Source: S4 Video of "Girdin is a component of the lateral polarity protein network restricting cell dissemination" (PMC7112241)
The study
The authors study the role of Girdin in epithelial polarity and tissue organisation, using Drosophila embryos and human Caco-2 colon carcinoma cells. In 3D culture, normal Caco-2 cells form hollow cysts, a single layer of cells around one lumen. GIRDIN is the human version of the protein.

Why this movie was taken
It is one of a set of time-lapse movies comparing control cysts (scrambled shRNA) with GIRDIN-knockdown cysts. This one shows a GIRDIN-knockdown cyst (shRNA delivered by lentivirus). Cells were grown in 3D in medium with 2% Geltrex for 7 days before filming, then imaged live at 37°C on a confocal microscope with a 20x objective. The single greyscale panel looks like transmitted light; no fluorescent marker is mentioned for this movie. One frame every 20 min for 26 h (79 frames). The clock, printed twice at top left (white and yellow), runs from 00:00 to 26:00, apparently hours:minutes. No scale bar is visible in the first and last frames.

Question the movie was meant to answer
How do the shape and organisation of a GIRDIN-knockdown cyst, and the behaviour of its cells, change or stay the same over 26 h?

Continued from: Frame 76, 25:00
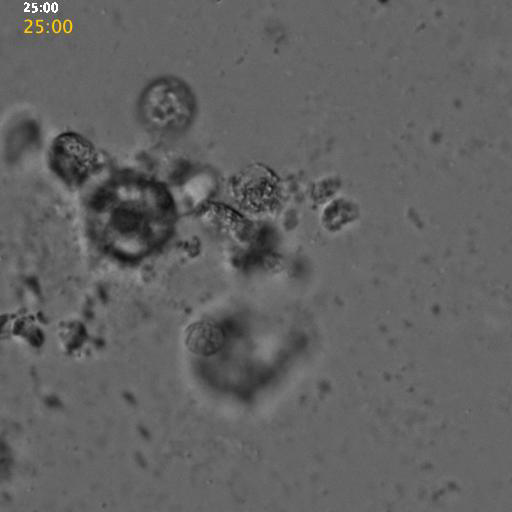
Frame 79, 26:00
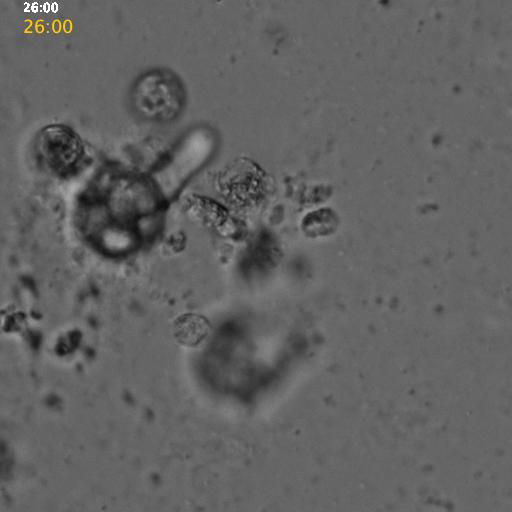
The cyst stays closed while the clear process on its shoulder goes on changing direction. The finger points to the granular cell at 25:20; at 25:40 only a short, very bright stub shows beside the spindle cell; at 26:00 a long, blunt finger points outward again from the same shoulder. Its extended length matches at 25:20 and 26:00, about 0.8 of the cyst's diameter, so the stub is probably the same finger seen end-on. Active bending by a living cell or passive swinging in soft medium would both fit; regrowth within 20 min is less simple.

Inside, the dark core gives way to several pale compartments divided by dark partitions, so calling it a stable cell was premature. One pale compartment, near the rim on the side facing the lobe, has kept its place since about 22:40 and roughly doubled its visible area. A small lumen or vacuole taking up fluid would fit, but focus contributes and no apical marker distinguishes them.

The cyst moves with its attached body and isolated cell, while the cell over the lobe slides just beyond its edge. At the broken flank, material continues fragmenting. Over 26 h, this cyst opened abruptly, re-formed smaller and remained cohesive, without a visible single lumen. The wild-type cyst filmed in the same way keeps one lumen and never opens, which fits a role for GIRDIN, though one cyst of each kind cannot prove it.

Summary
Caco-2 cysts depend on cell-cell junctions and contractile actomyosin to keep the epithelium closed, and on polarised secretion to keep one lumen. Here GIRDIN-depleted cells begin as a crowded, rounded mass with a disorganised side, nearby loose cells and no evident single cavity. The cyst keeps its size until about 07:20, tightens by roughly a tenth in area by 08:00, then abruptly opens or tilts by 08:20, on the border that had looked smoothest. Between 09:40 and 11:20 a cluster about three quarters as wide as the original cyst rounds up and closes, while a blurred lobe remains at another depth. From 22:20 to 26:00 the cluster moves by nearly its own diameter while the lobe stays put, so they are probably mechanically separate. From 15:20 dark material bulges from the cluster and is later left behind, consistent with extrusion, while bodies at the broken flank fragment. A clear, blunt process on the cluster's shoulder, first shown whole at 13:40, points in changing directions until 26:00; thin lines and sheets that seem to link the cluster to its neighbours are mostly its walls. The cluster remains closed from 11:20 onward, probably through residual adhesion and tension.

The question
The movie answers descriptively, but only partly as a test of GIRDIN function. The cyst changes greatly: one large mass (00:00) becomes a smaller rounded cluster, a separate lobe and loose, fragmenting bodies (10:20, 18:00, 26:00). Some cohesion persists, because the cluster re-forms by 11:20, keeps a steady size after 18:00 and evens out its border after displacement at 22:40–23:40. No single lumen is seen; several pale compartments appear at 26:00. The wild-type cyst filmed in the same way keeps one large lumen in an even cell layer and an unbroken border for 26 h, and two other knockdown cysts also show crowded interiors. This is consistent with weakened cohesion and lumen organisation after GIRDIN loss. One unlabelled cyst, viewed mainly in one plane, cannot establish polarity, cell death or cause; many scrambled-shRNA and rescued cysts are needed.

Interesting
1. The cyst tightens only in the last 40 min before opening at 08:20, so its own contraction may overload weak contacts. Confidence is low to moderate, since tilt or cell death could contribute. Imaging E-cadherin and myosin in 3D, with myosin inhibition or laser cuts, would test this.

2. The cluster's shoulder carries a clear finger, seen extended at 13:40, 18:40, 21:00, 24:40 and 26:00 with a similar length, about 0.8 to 1.1 cluster diameters, but in different directions. One lasting process that pivots is more likely than repeated outgrowth, because typical blebs expand within about 30 s and retract within a couple of minutes (PMC4632591). Confidence is moderate for persistence and low for its cause: the finger may be moved by a living cell or sway passively. Membrane and F-actin reporters at intervals of seconds, with optical sections and myosin inhibition, would separate these.

3. One pale compartment in the smaller cluster keeps its place and roughly doubles its visible area between 22:40 and 26:00, beside several others. These may be multiple small lumens from misplaced apical domains, or vacuoles. Confidence is low because focus changes. Optical sections with podocalyxin and ZO-1 labels, in knockdown, control and GIRDIN-rescued cysts, would distinguish them and test whether GIRDIN is responsible.

